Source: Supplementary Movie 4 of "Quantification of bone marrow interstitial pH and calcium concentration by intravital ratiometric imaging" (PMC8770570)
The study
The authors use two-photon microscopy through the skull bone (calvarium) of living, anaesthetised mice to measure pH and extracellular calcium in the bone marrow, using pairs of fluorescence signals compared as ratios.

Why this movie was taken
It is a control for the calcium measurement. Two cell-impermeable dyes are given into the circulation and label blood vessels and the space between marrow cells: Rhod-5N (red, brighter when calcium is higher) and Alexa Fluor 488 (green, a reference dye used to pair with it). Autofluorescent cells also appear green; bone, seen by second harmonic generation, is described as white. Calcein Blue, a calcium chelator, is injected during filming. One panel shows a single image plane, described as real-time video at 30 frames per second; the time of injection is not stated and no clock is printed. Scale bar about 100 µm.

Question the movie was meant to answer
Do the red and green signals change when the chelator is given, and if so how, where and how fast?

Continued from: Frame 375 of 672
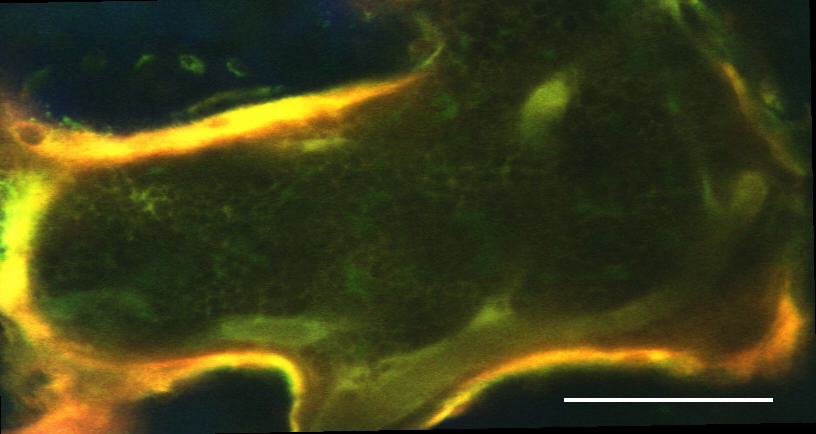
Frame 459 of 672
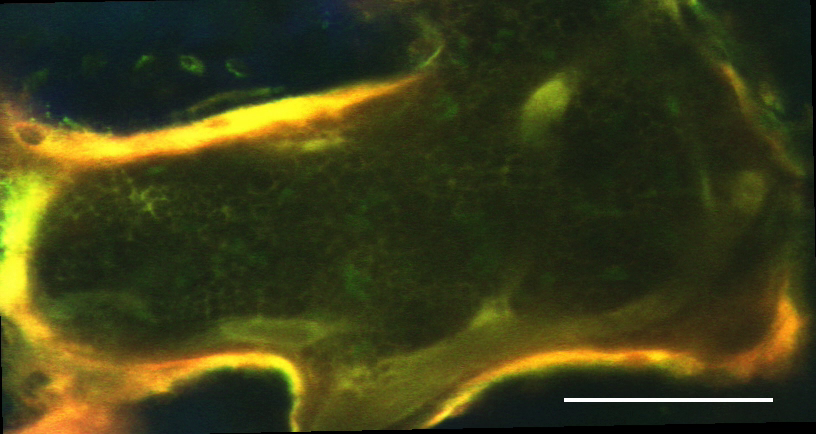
The chelator pulse continues to wash out of the faster vessels over these 2.8 s, gradually and without a sudden step. In the curved sinusoid by the closed end the Alexa Fluor 488 excess shrinks while Rhod-5N rises a little. Opposite changes in the two channels cannot come from movement and suggest that plasma free calcium is beginning to recover. The vessel along the lower bone loses more of its excess and of Calcein Blue's own signal, but both vessels still lean toward Alexa Fluor 488, so clearance is partial.

The branched interstitial patch stays sharp and keeps its lean, and the rounded body beside the thin far vessel remains shifted, as expected if Calcein Blue leaves them slowly.

The closed-end rim changes differently: Calcein Blue's signal there keeps growing as it fades from blood, and Rhod-5N falls along the upper part, where it is no longer saturated. The chelator is probably binding to the calcium-rich bone surface, as related dyes do when they label bone. The probable osteocytes remain crisp, leaving little room for movement. With no large excursion for over 7 s, the earlier movements now fit disturbance around injection better than the regular breathing I favoured.

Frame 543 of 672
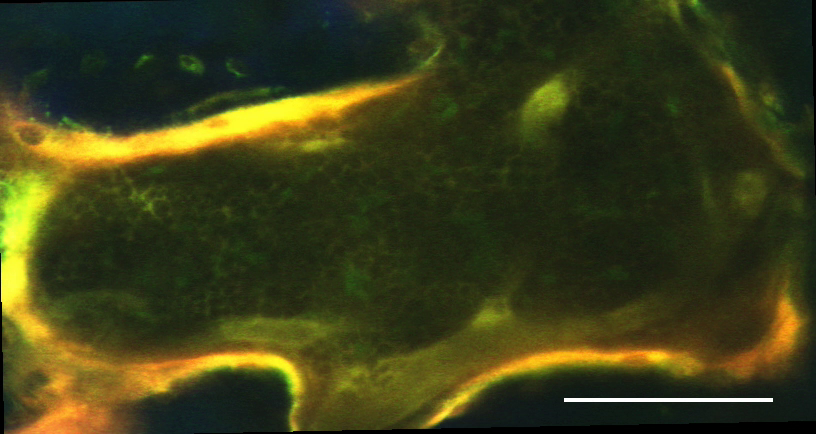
The marrow's response to the chelator is now in a slow tail. Over these 2.8 s the curved sinusoid by the closed end continues to lose its Alexa Fluor 488 excess, without a step, and becomes a faint band closer to the mixed-dye balance of its surroundings, with Rhod-5N edging up. The balance of the vessel along the lower bone changes little, so most of its fading came earlier. This slowing fits a bolus diluting toward a lower circulating level of Calcein Blue, helped perhaps by clearance and by calcium returning from blood or bone.

The branched interstitial patch keeps its form and its lean toward Alexa Fluor 488, and the rounded body beside the thin far vessel stays shifted. Both remain consistent with slower exchange than in the fast sinusoids. At the closed-end rim Rhod-5N keeps falling along the upper part while Alexa Fluor 488 holds and Calcein Blue's signal still rises slightly, so the chelator is probably accumulating at bone as it leaves the blood. The probable osteocytes stay crisp, so movement explains little here, though spillover of chelator fluorescence still prevents sizing the calcium change.

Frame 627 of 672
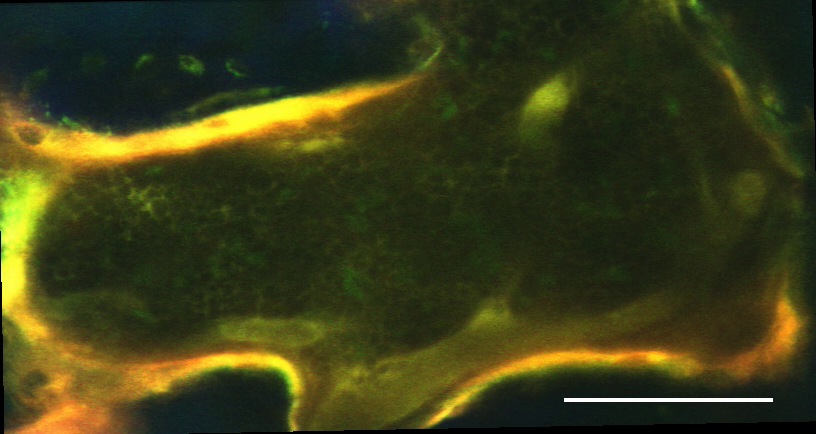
The marrow has nearly settled after the chelator pulse, with only a faint further change over these 2.8 s. The curved sinusoid by the closed end loses a little more of its Alexa Fluor 488 excess and now barely stands out from the surrounding marrow, while the vessel along the lower bone and the broad band in the gap hold their mixed-dye balance. This fits Calcein Blue having mixed through the blood and now falling slowly, probably by leakage into tissue and clearance by the kidneys.

The branched interstitial patch and the rounded body beside the thin far vessel keep their lean toward Alexa Fluor 488, varying no more than between neighbouring frames, and Rhod-5N shows no clear rebound in either. Chelator lingering between cells is the likeliest reason. The fast sinusoids differ: Rhod-5N in the curved vessel holds the small rise it has made since the peak, so plasma free calcium has probably recovered in part. At the closed-end rim Calcein Blue's signal has levelled off, while Rhod-5N in the upper part declines slightly further against steady Alexa Fluor 488.

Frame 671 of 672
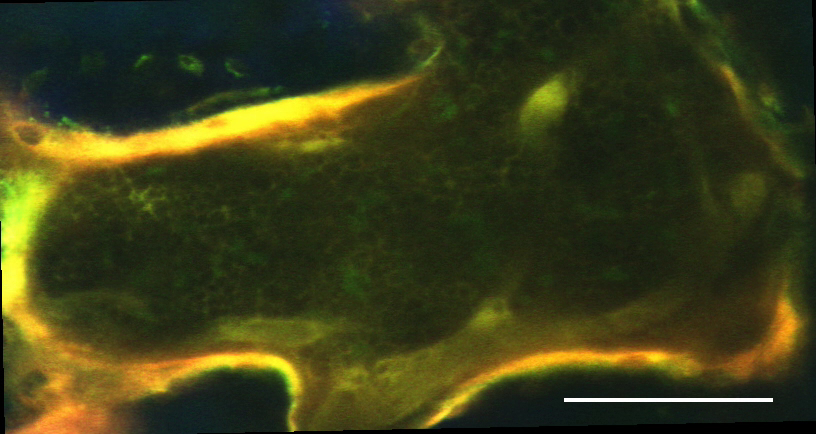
The marrow shows little further response over this last 1.5 s, so the chelator's effect ends in a slow tail with only partial recovery. The curved sinusoid by the closed end stays faint and close to its surroundings, and the vessel along the lower bone holds its balance. The branched interstitial patch and the rounded body beside the thin far vessel keep their lean toward Alexa Fluor 488, with no Rhod-5N rebound. The probable osteocytes stay sharp, so movement is not hiding a large change.

Across the movie, Calcein Blue appeared in the fast sinusoids and Rhod-5N fell there within about a second, the fluid between cells followed more weakly over the next few seconds, and the bone surface came last. The vessels have since regained roughly two-fifths of their lost balance, partly because Rhod-5N rose again, whereas the mesh has hardly recovered. At the closed-end rim Calcein Blue has accumulated and Rhod-5N has dropped by about an eighth since the stray brightening ended, with Alexa Fluor 488 steady, so calcium available to the dye is probably lower at bone too. Chelator fluorescence in the Alexa Fluor 488 channel still prevents sizing any of these falls.

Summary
Marrow cells sit in fluid that exchanges with blood through leaky sinusoids (PMC12625855), inside a bone-lined cavity. Both dyes mark plasma and this interstitial mesh, so a circulating chelator should reach vessels first and the mesh later.

For about the first 6 s the tissue moved repeatedly through the imaged slice, and dye balance showed no separable response. From about 6.2-6.4 s Calcein Blue's own fluorescence appeared in the curved and lower-bone vessels, in the channel that also carries the bone signal, and within a second in the others. Rhod-5N there fell by about a fifth while the Alexa Fluor 488 channel rose, probably through spillover of chelator fluorescence. The interstitial mesh began to follow at about 7.5 s, was half shifted at about 8.5 s and settled near 12.5 s; the rounded body by the far wall was half shifted at about 10 s. The vessel shift peaked at about 9-10.5 s and then partly reversed, with Rhod-5N rising again in the curved and lower vessels. The mesh stayed shifted to the end at 22.4 s, while Calcein Blue accumulated along bone surfaces. A brief brightening of the whole field at 7.2-9.7 s included bone matrix and is probably stray light. The movements died away by about 9 s; their cause is unproven.

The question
Yes for Rhod-5N, partly for calcium. Rhod-5N falls when the chelator arrives: by about a fifth within a second in vessels, then by roughly a tenth between cells over several seconds. Frames 1 and 135 precede the shift; frame 291 shows it strongly; by frame 671 the vessels have regained about two-fifths of their lost balance and the mesh almost none. The closed-end rim changes last: between frames 289 and 671 Rhod-5N in its upper part drops by about an eighth with Alexa Fluor 488 steady. The Alexa Fluor 488 channel is not a clean reference after injection, because in the vessels it rises and falls with Calcein Blue's own signal. Rhod-5N also responds weakly above about 0.5 mM calcium, at least in gel particles (PMC8456324), so the fall in free calcium cannot be sized. Delay from injection is unknown.

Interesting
1. Neighbouring vessels differ in timing: the thin far vessel fills early, while the rounded body beside it turns about 2-3 s later and stays shifted. This could mean uneven perfusion, or that the rounded body is not a vessel. Timing confidence is fairly high; cause is low. Test by tracking red-cell speed and an inert bolus dye with endothelial labelling.

2. The interstitial mesh keeps its lean after vessels begin to recover. Chelator may be held between cells, or calcium resupply may be slow. Confident in persistence, not in mechanism. Test with calcium-saturated Calcein Blue, chelator without the dyes, and longer separate-channel recording.

3. Calcein Blue builds up on bone surfaces within about 15 s of reaching the marrow, as it leaves the blood, and Rhod-5N falls at the closed-end rim. The chelator probably binds exposed mineral, as calcein does when it labels mineralizing surfaces (PMC6874181); whether free calcium falls there, or Rhod-5N is displaced or quenched, is open. Fairly confident in the build-up, less in its meaning. Test with lower gain, depth stacks, vehicle injection and a non-fluorescent chelator.

